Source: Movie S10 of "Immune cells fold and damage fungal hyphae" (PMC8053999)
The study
The authors use live imaging of macrophages given Candida albicans, a fungus that forms long filaments, to study how these immune cells physically handle filaments, and the part played by the cytoskeleton and surface receptors.

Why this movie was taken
It is part of the work on macrophage actin. Mouse bone marrow-derived macrophages were given filaments of the C. albicans tup1Δ mutant, which constitutively forms long pseudohyphae. The filaments were fixed beforehand, so they are dead and cannot grow. Blue (cyan in the frames): Calcofluor White, which stains chitin in the fungal cell wall. Orange-red: SiR-actin, a live dye for F-actin, here reporting macrophage actin. Single panel, described as live 3D imaging; the movie represents 107 min of real time. No clock or scale bar is visible in the frames supplied, and the exact frame interval and scale are not given. The last frame is almost empty; the reason is not stated.

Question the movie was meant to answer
Where is macrophage actin found relative to the fungal filament, and does its distribution change over time?

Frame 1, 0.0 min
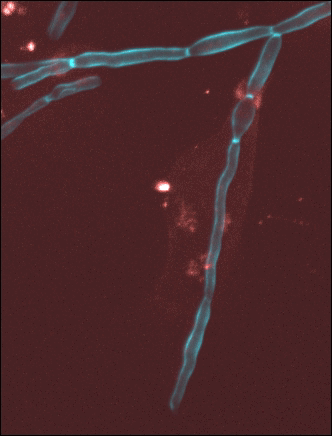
A macrophage is handling a filament longer than its own spread body, and its F-actin is already concentrated at particular contact sites. The filament is a branched chain of elongated tup1Δ cells joined end to end. Calcofluor White outlines their chitin walls and is brightest at the septa, where chitin is dense and the chain narrows. In other work, macrophages recognise Candida wall sugars through receptors such as Dectin-1 and the integrin CR3. These drive actin polymerisation that pushes membrane around the target, and on hyphae too long to enclose, actin can persist as a cuff around the filament at the phagocytic cup's rim.

Here the macrophage appears as a faint SiR-actin haze spread along the side branch, tapering toward the branch point. At that tapered end, F-actin flanks both sides of a septum, between an elongated cell and a swollen one. This fits a cuff seen in section, though two separate adhesions are possible. Weaker patches lie further along, some against the wall, while the branch's far tip extends beyond the visible cell. Engulfment therefore looks incomplete, although a thin membrane would be missed.

Because the fungus is dead, later bending or breakage could not come from growth; macrophage force would be the leading explanation.

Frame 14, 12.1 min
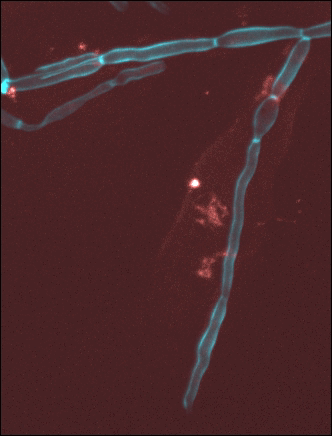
The macrophage keeps its actin-rich grip on the same septum while the fungal chain moves, so this contact travels with its target. F-actin repeatedly crosses the filament here, most clearly in the first few minutes. This favours one cuff around the filament over two separate adhesions. The cuff remodels as it persists: it tightens at the septum, broadens, and now extends along one side of the proximal cell, suggesting actin turnover rather than a fixed ring.

The dead chain first slides toward the macrophage along the branch's axis, by about a third of the swollen cell's length in 5.6 min. It then reverses by about half that length and swings sideways, while specks on the substrate stay put. The cuff is present in both phases, so its presence alone does not set the direction. The macrophage's outline and inner actin patches shift too, and one patch now reaches the wall through a short strand. Macrophage pulling is likely at first, but forces on the chain outside the field could contribute, since a neighbouring filament moves even further. The branch tilts without clearly folding at the gripped septum, so any force there has produced no obvious sharp bend.

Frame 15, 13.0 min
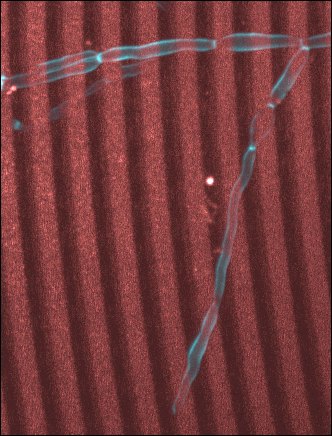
The macrophage probably still has hold of the branch and is drawing it toward its own body. In under a minute the branch shifts distally along its length, away from the parent chain, and tilts slightly. The branch point moves with it, and the parent-chain cell beside that point swings about its septum while the chain farther along barely moves. Dead filament cannot generate this movement, so the pattern suggests force transmitted through the branch, with the parent chain flexing at a septal joint. Drift of the whole field is unlikely, because the bright SiR-actin-positive body within the macrophage's haze moves the opposite way, toward the filament. The gripped septum still does not fold appreciably.

A little F-actin remains visible beside that septum, but banding in this frame masks weak SiR-actin and the fainter walls. The apparent loss of the larger cuff, macrophage outline and inner patches therefore cannot be read as actin disassembly, nor the gaps in Calcofluor White as wall breakage.

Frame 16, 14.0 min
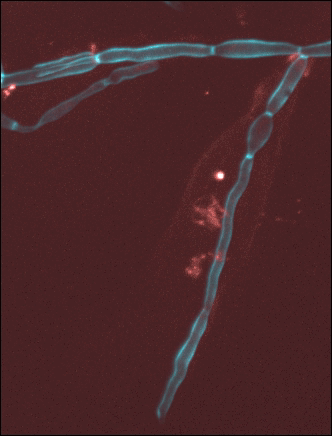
The macrophage has probably advanced its actin-rich front along the branch while still drawing the branch inward. With the banding gone, the strongest contact-associated F-actin flanks the branch base, about one fungal cell beyond the septum gripped earlier, where little now remains. Faint SiR-actin runs along both sides of the two proximal branch cells and converges on this site, as expected if the rim of a phagocytic cup has moved forward. The transition was masked, so a moving cuff cannot be told from one dismantled and rebuilt, and the parent chain may be blocking further advance.

The branch again shifts distally, its free tip swinging outward. The parent-chain cell beside the branch point is lowered with it while more distant cells barely move, supporting transmitted pulling. Inner actin patches persist, one still linked by a strand to F-actin at the wall, so that contact may share the load. The walls are continuous, confirming that nothing broke, and the distal tip remains outside the visible macrophage.

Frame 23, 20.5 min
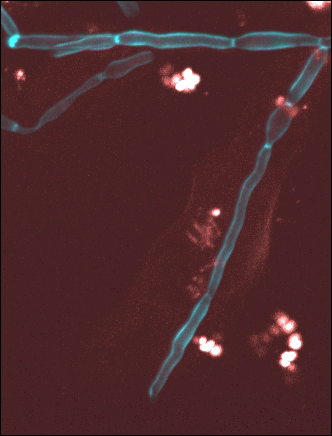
The macrophage appears to lose and then rebuild its grip, so it holds the branch through repeated actin assembly rather than one steadily advancing front. F-actin at the branch base fades to a weak patch by about 17 min while the branch slips back outward, toward the parent chain. By 18.6 min a cuff flanks the middle of the first branch cell and the branch has been drawn inward again, as expected if cuff assembly and pulling are coupled. The cuff then slides back to the septum gripped at the start and compacts there as the branch slips outward once more. The narrow, chitin-rich septum may be a natural catching point, but still shows no clear fold.

The inner actin contact first slides along the wall, then moves in with the branch, so it is probably a weak, intermittent anchor. A faint actin streak now lines the opposite flank of the macrophage. The saturated clusters shift rapidly outside the cuff and are probably loose material.

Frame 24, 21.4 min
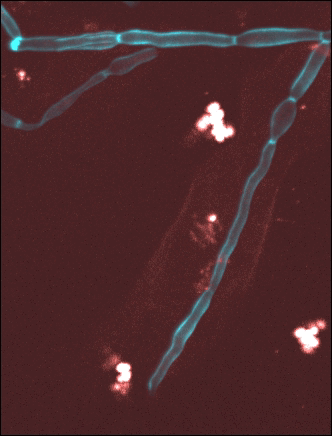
The macrophage has let go of the septum: the F-actin cuff that was compact there is gone in under a minute, probably through rapid disassembly. The septum stays sharp, as does a small SiR-actin speck beside it, so focus loss or bleaching is an unlikely cause. The branch slips further outward along its length, and the parent-chain end attached to it rises again, as expected if tension was released and the septal joint sprang back. However, the slip had begun about two minutes earlier, while the cuff was at its densest so far, so releasing the cuff cannot have started it and a cuff alone does not guarantee inward pulling.

The macrophage has not abandoned the filament. A small F-actin patch persists at the branch base, and a faint SiR-actin sheet now reaches toward it, probably a thin extension from which the next cuff could form. Farther along, inner actin patches lie closer against the wall and may keep a weak hold. The streak on the macrophage's flank has thinned to a faint edge, so actin is also reorganising away from the cuff.

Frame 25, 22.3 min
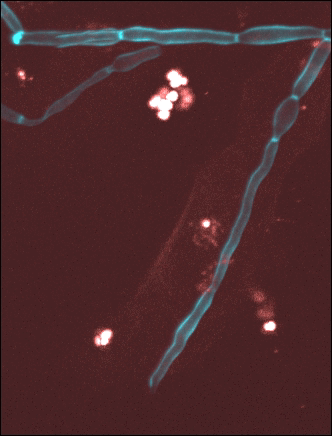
The macrophage appears to be re-engaging the branch base rather than regripping the old septum. The F-actin patch at the base persists and has brightened slightly, and a new, weak patch has appeared along one flank of the first branch cell. The faint SiR-actin sheet is now more evident on both sides of the proximal branch, probably a thin extension spreading toward the base, though no cuff is yet visible across the filament.

This early contact is not pulling the branch in: the branch slips slightly farther outward. The parent chain shifts with it along its whole visible length, and so does the neighbouring filament, while substrate specks stay put. I would therefore soften my earlier spring-back reading, because recoil at one septal joint cannot explain all of this; force from outside the field probably contributes.

Deeper in the cell, the bright inner body moves away from the filament while F-actin patches remain at the wall, so the macrophage's contents are not simply carried along with the branch.

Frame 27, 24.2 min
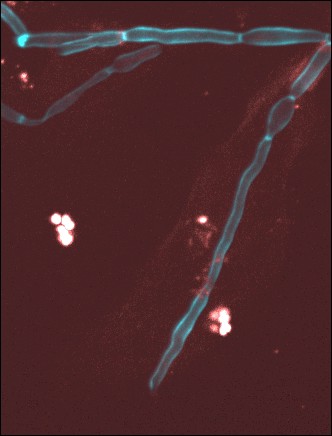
The macrophage has rebuilt an F-actin grip on the first branch cell, and inward pulling resumes as it does so. At 23.3 min, patches appear on both flanks of this cell just above the old septum, as expected of a new cuff in section, while the branch still slips outward. By 24.2 min F-actin has spread along both sides of the cell toward the base, and the branch base and tip have shifted inward. I earlier favoured re-engagement at the base; the rebuilding in fact began near the old septum. Pulling probably needs an established actin collar, since the first patches did not stop the slip.

The two proximal branch cells tilt by a few degrees while the distal part barely turns, so the chain flexes slightly without folding sharply at a septum. The broad SiR-actin streak running from the new grip along the macrophage's flank may be actin carrying that load. Inner wall contacts persist. Weak signal at a distant parent-chain septum could mark another contact contributing outside force.

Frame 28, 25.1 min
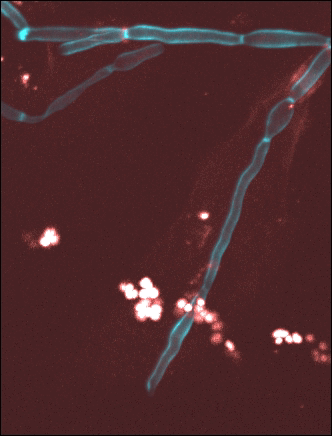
The macrophage is consolidating its new grip and still drawing the branch inward. F-actin has gathered into thicker patches on both flanks of the first branch cell, mainly its half nearer the old septum, while signal at the base has shrunk. This is what a cuff tightening around the cell would look like in section. The branch shifts slightly farther into the macrophage with its septa unbent, again pairing an established cuff with inward pulling.

SiR-actin streaks now run back from the grip along both flanks of the macrophage, where previously one was prominent. They may be cortical actin bundles spreading the load into the cell body, although membrane folds are possible.

The parent chain tilts: its near end lowers with the branch while its far end rises, as does the neighbouring filament. F-actin-like signal at the distant septum is also brighter, strengthening the case for a second contact, perhaps another macrophage, pulling there. Loose clusters now obscure some of the inner wall contacts.

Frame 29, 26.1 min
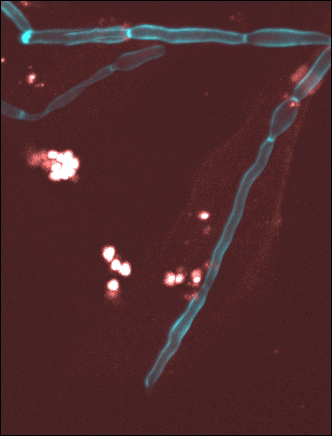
The macrophage's new collar is changing shape and the inward pull has paused: the branch slips slightly outward and tilts, its tip moving outward while its base swings sideways. So an established collar does not guarantee net pulling; it may be slipping, or force on the parent chain may briefly exceed its own.

F-actin on one flank of the first branch cell has compacted into a rounded patch with a gap between it and the wall, while on the opposite flank it spreads across the cell's distal half. The wall moved farther than the detached patch, consistent with a loosening hold, though the cuff may simply be tilted in this view. Small patches now flank the old septum, so actin is gathering there again, and signal at the branch base has faded.

The streaks behind the grip have thinned into faint edges outlining a wide, spread cell, so cortical actin probably redistributed. The parent chain shifts lengthwise and its far end drops, while a short side filament there folds into line with it, suggesting rolling or hinging under outside force.

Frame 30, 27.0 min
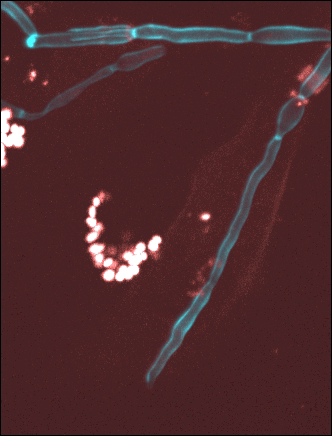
The macrophage is holding on while the branch is drawn outward: the chain slips back toward the parent along its length, and the collar moves with it. The F-actin patches on the first branch cell travel nearly as far as its wall, with no widening gap on the flank where the hold seemed to loosen. I would therefore withdraw that loosening; the grip has probably stayed attached and yielded to a stronger outside force.

F-actin is building despite the lost ground. Patches on both sides of the old septum and on the outer flank of the first cell are brighter, giving two neighbouring grip sites, perhaps because load promotes actin assembly. The streak along the macrophage's flank is sharper and straighter, as expected of cortical actin under tension.

The parent chain shifts lengthwise by a similar amount while the neighbouring filament barely moves, so the outside pull probably acts on this chain specifically. The branch's base swings more than its tip, still without a sharp septal fold.

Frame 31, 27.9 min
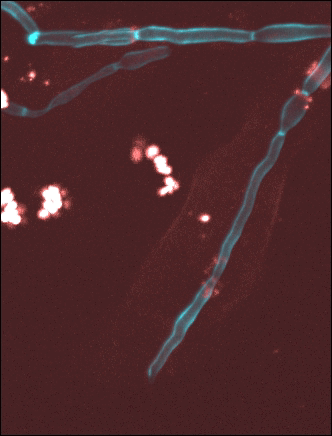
The macrophage is still being overpowered at the branch base, but it is adding F-actin contact deeper along the filament. The whole branch slips farther outward, and most of the collar on the first branch cell travels with it. Its outer-flank patch has narrowed and now lies flush with the wall, fitting a hold that persists under load.

At the old septum, F-actin patches remain on both sides. The sharp SiR-actin speck that has accompanied this part of the branch since about 20 min now lies farther down the shoulder of the swollen cell. It moves separately from the patches, so it is probably an independent particle or vesicle rather than a sliding part of the cuff.

Inner F-actin that lay mainly to one side of the filament now overlaps it and appears on both flanks, perhaps the start of a second cuff.

The flank streak fades although the branch is still being drawn out, weakening my tension reading. The neighbouring filament now shifts along with the parent chain while substrate specks stay put, so I withdraw the claim that the outside pull acts on this chain specifically.

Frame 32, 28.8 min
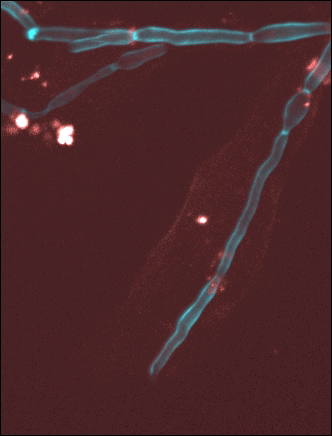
The macrophage is shifting its hold away from the old septum and onto the first branch cell, while the branch still creeps slightly outward and swings sideways. F-actin beside the septum has dimmed, but the outer-flank patch on the first cell has brightened and compacted, so this is probably local disassembly at one grip site rather than general release.

The separate SiR-actin speck on the swollen cell's shoulder keeps about the same distance from the septum and does not dim with the cuff there, which supports its being an independent body, for now resting against the wall. The inner patches also persist on both flanks and roughly follow the filament, but have not merged into a clear second cuff.

The macrophage's flank edge is again visible, and faint SiR-actin lines the outer side of the swollen cell, perhaps a thin spreading sheet. The parent chain's side filament swings back out, so its earlier folding was reversible, fitting a hinge or rolling rather than damage.

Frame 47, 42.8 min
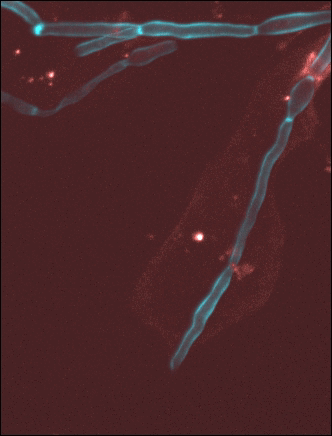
The macrophage goes through further rounds of losing and rebuilding its grip, ending with its densest collar so far. F-actin gathers at the old septum by 31.6 min, largely fades by 33.5 min, and returns by 35.4 min. The chain then lurches outward by almost a third of the swollen cell's length in under a minute. The F-actin left on the outer flank hardly moves, so it ends up on the swollen cell's shoulder, as if the chain had been drawn through a slipping grip, and then fades. The branch is farthest outward at 38.1 min, with the parent chain's near end raised. As a dense collar rebuilds by 40.9 min and spreads along the first branch cell, the branch moves partway back inward, although inward movement began before this collar was dense.

The inner F-actin stays at its narrow junction throughout, growing into a one-sided cluster. It is a more durable contact than I proposed, but not a second cuff. The bright speck crosses over the swollen cell from one flank to the other by 33.5 min, then holds position as the wall slides past, so it is not firmly attached.

The macrophage's rounded far margin is now visible, with only the branch tip beyond it. The wall signal weakens inside the collar; tilt out of focus could explain that, so I cannot call it folding or breakage.

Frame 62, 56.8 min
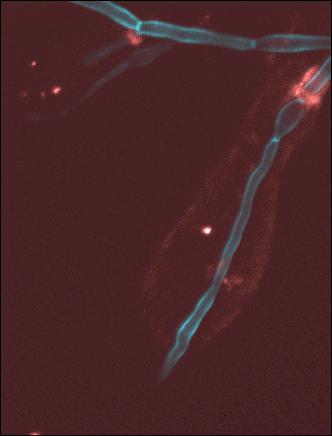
The macrophage now keeps a collar instead of losing it, and a strong inward pull follows. F-actin becomes patchy by 44.7 min without being lost, then forms a dense band across the filament at the old septum by 47.5 min, lining both flanks of the first branch cell. The branch stays almost still until about 54 min, then moves inward by about a third of the swollen cell's length in under 3 min, so the pull comes many minutes after the collar has formed. The collar moves less than the swollen cell and ends just proximal to it, so the chain probably slides partly through the grip. The inner F-actin is also left behind as its narrow junction moves deeper, so I withdraw the idea of a durable anchor there.

The parent chain pivots as its near end descends and far end rises, bending modestly at a septum where F-actin has accumulated. That patch may mark a second contact acting as a fulcrum. The swollen cell's faded outline has recovered, supporting a focus or tilt effect; the first cell's end remains dim within the collar, so slight folding there cannot be excluded. The blurring tip and neighbouring filaments suggest tilting in depth.

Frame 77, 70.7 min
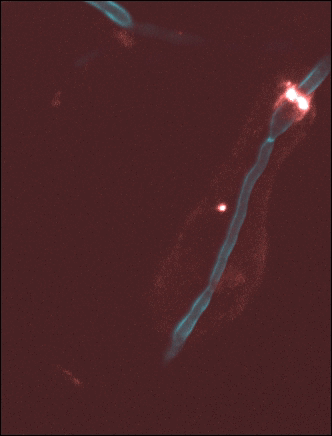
The macrophage has condensed its collar into a dense F-actin ring at the old septum, its strongest accumulation yet. F-actin on the first branch cell's flanks retracts to a narrow band by about 61 min. The band then intensifies, saturating by 69 min as two lobes joined across the septum, as expected of a ring seen in section. F-actin also spreads over the swollen cell's shoulder. The faint cell outline and inner patches do not brighten, so local assembly is likelier than a focus effect alone.

Pulling does not simply scale with this build-up: the branch slips slightly outward by 61 min, then creeps back inward as the ring thickens. The bright inner body moves toward the filament and ring, suggesting internal rearrangement.

Meanwhile the parent chain fades progressively, while the segment beyond its actin-marked septum stays sharp. It is probably bending out of the imaging plane at that joint. The gripped septum shows no obvious in-plane fold, but the ring hides the joint, and bending in depth remains possible.

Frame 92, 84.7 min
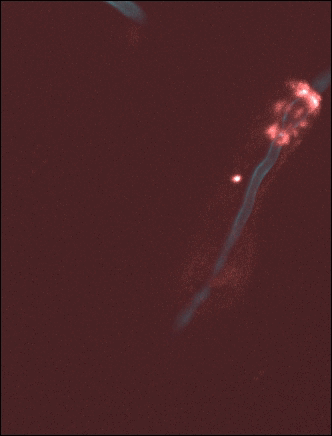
The macrophage takes apart its single dense ring and redeploys F-actin along the filament. By 75.4 min F-actin has left the swollen cell's shoulder and spread over the first branch cell, where it resolves into several transverse bands by 78.2 min, with a bright one back at the old septum. A continuous sheath then lines the swollen cell down to its distal septum by 80 min, breaks into patches, and persists mainly at the two septa by 84.7 min. The swollen cell already lay within the macrophage's outline, so this is probably fresh actin assembly on enclosed membrane, like the "actin flashes" described on phagosomes, rather than first engulfment.

The first branch cell blurs abruptly beyond the gripped septum and its angle to the swollen cell increases slightly. Folding there, partly in depth, is now more plausible, but the distal tip and macrophage margin also fade, so whole-chain tilt remains possible. The bright inner body advances toward the collar until about 80 min, then stalls.

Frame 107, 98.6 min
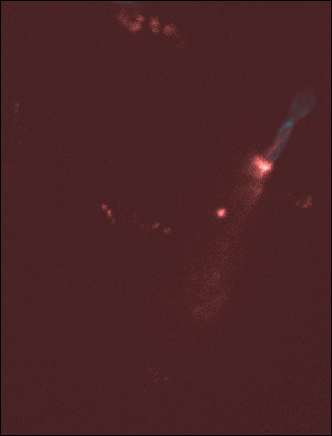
The macrophage appears to give ground, backing its actin collar along the filament toward the distal tip. F-actin briefly re-forms a nearly continuous sheath around the swollen cell, but between 89.3 and 91.2 min it clears from the old septum and sheath and concentrates at the distal septum. The collar stays there until about 96 min, then moves deeper. It uncovers that septum and a stretch of the next cell about as long as the swollen cell, roughly a third of that much longer cell as first seen in plane, while the swollen cell shifts only slightly toward the parent chain. The grip therefore moved relative to the wall. The bright inner body has been retreating since about 88 min, before the collar left the distal septum, reversing its earlier advance, so much of the macrophage is probably withdrawing.

A thin SiR-actin strand remains along the uncovered cell, perhaps a retraction fibre. The loss of actin around the swollen cell weakens my view that its sheath marked an already enclosed segment; it may have been a cup edge, though actin-poor membrane could remain.

The chain shows no sharp fold at the uncovered septum. Calcofluor White fades deeper than the collar while the macrophage's haze persists, so that part probably tilted out of plane; hidden folding or breakage cannot be excluded.

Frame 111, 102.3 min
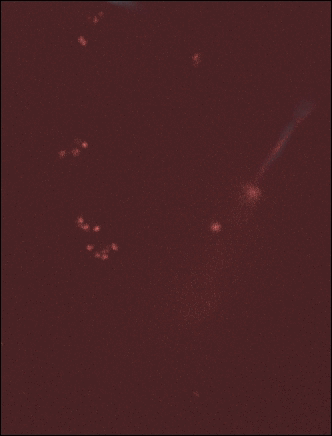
The macrophage continues to pull its actin collar back along the filament toward its own body. The collar retreats in steady but shortening steps, together more than half the swollen cell's length in under 4 min, while the swollen cell itself shifts by little more than a tenth as far at most. The collar is therefore sliding over the wall, with little sign that it drags the chain. The bright inner body also moves deeper but only a little over half as far as the collar, narrowing the gap between them, while the faint far margin hardly shifts. The macrophage's front is therefore probably shortening, rather than the whole cell backing away.

The SiR-actin strand lengthens behind the retreating collar, which supports a retraction fibre or membrane tether left attached to the uncovered cell.

The collar dims and spreads, as would fit loss of F-actin, but the inner body, macrophage haze and fungal walls blur and fade with it. Defocus or tilt therefore explains at least part of the loss, and neither collar disassembly nor the state of the hidden distal chain can be judged.

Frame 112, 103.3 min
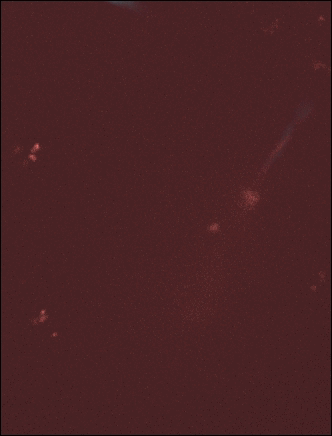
The macrophage continues to draw its actin collar inward along the filament, with no sign that it re-engages the uncovered cell. The collar takes another short step deeper, while what remains of the fungal wall shifts the same way by only about a fifth as far, which is within the uncertainty for so faint a wall. The collar is therefore still mostly sliding, and no added pulling on the chain can be claimed. The bright inner body hardly moves along the filament, so the collar closes on it again. This fits shortening of the macrophage's front, although one step cannot exclude withdrawal of the cell body.

The SiR-actin strand still runs along the uncovered wall and leads back toward the collar, as expected of a tether or retraction fibre. Its outer end is fainter, perhaps because it is detaching or losing actin. However, collar, inner body and wall all fade together, so progressive defocus prevents reading this as disassembly.

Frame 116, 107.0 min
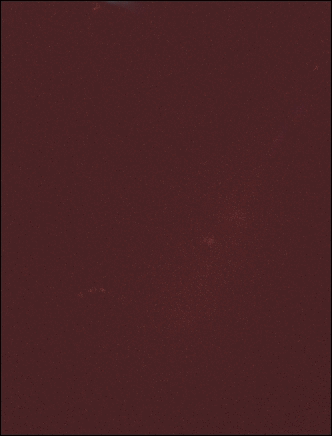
The macrophage keeps drawing its actin collar inward along the filament, and its interior now follows more clearly. The collar moves steadily deeper, while the bright inner body travels roughly three-fifths as far, so the gap between them still narrows. The front is probably shortening while part of the cell withdraws. What remains visible of the branch wall shifts only slightly, so most of this motion is probably still sliding.

The collar ends as a diffuse patch while the inner body stays more compact. That could include actin disassembly, but a different depth would do the same. The SiR-actin strand along the uncovered cell breaks into faint pieces, then nearly disappears, so its detachment cannot be judged.

The branch wall almost vanishes, yet fixed chitin should not vanish in minutes, and the far segment of the parent chain, beyond its bend, stays faintly visible. The branch has probably left the imaged depth, so this near-empty ending shows neither macrophage death nor a broken or digested filament.

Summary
A macrophage grips a dead, branched *C. albicans* filament with F-actin collars that repeatedly assemble, disassemble and shift along the wall. Receptor-triggered actin assembly, known from other work, probably builds them; in other macrophages such cuffs on hyphae depend on integrin activation and can last 90 min (PMC5897098). At 0 min F-actin flanks one narrow septum. Over the first 41 min the grip is lost and rebuilt several times: it is gone from the septum at 21.4 min and back there and on the first branch cell by 27.0 min. Meanwhile the branch slides in and out, ending farthest outward at 38 min, more than one swollen-cell length from its starting position. Some rebuilding accompanies inward movement, as at 24.2 min, but the branch also slips outward with dense cuffs, as at 20, 27 and 36 min. From 40.9 min a collar is never lost, and a sharp inward shift follows at about 54 min. F-actin condenses into a dense ring at the septum by 70.7 min, spreads over the swollen cell by 80 min, then moves to that cell's distal septum by 91 min. From about 96 min it retreats deeper, almost entirely sliding over the wall. The chain then leaves the imaged depth, so its fate is unknown.

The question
Macrophage F-actin is concentrated where the cell contacts the filament, chiefly as a collar at the septum between the first branch cell and the swollen cell, and on the walls beside it. Weaker F-actin lies along deeper wall, at the cell edge and in the interior. The distribution clearly changes: septal at 0 min, lost there at 21.4 min, on two neighbouring sites at 27.0 min, a dense ring at 70.7 min, a sheath near 80 min, and at the distal septum by 91 min. The amount changes too: contact F-actin repeatedly falls to low levels before 41 min, then stays several times higher from about 46 min. The movie answers location and change clearly until about 94 min. It answers only partly whether the collar fully encircles the filament, and not whether actin folds or breaks it. Fading after about 100 min cannot be read as disassembly.

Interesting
1. F-actin repeatedly returns to septa (0, 35, 47.5, 70.7, 91 min), though it also spends minutes on the plain wall of the first cell. Narrowing could catch the collar, or septal wall chemistry could favour receptor binding. The recurrence is fairly certain in this one cell; the cause is not. Compare collar positions on filaments of varied shape, and on uniform and constricted coated fibres.

2. Collar amount does not predict pulling: over the first 57 min, contact F-actin and the branch's next step along its axis are uncorrelated (rank correlation 0.10, 60 steps). The collar may act as a slipping clutch, with other force opposing it, perhaps from a second contact on the parent chain. The outward lurch at 36 min, when the chain slid past F-actin that stayed almost still, fits this. Confidence is moderate, because tilt and outside forces confound displacement. Image a wider field in 3D, measure force with an optical trap, and inhibit myosin II or block CR3.

3. A transient F-actin sheath covers the swollen cell around 80 min and is largely gone by 91 min. It could be an actin flash on enclosed membrane or a cup edge advancing and withdrawing; I cannot choose. Flashes occur on phagosomes holding the fungus *Cryptococcus*, but heat-killed cells evoke far fewer (PMC2920849), so a fixed filament is not an obvious trigger. A membrane marker with an outside-only wall label, added live, would show whether this segment was enclosed.

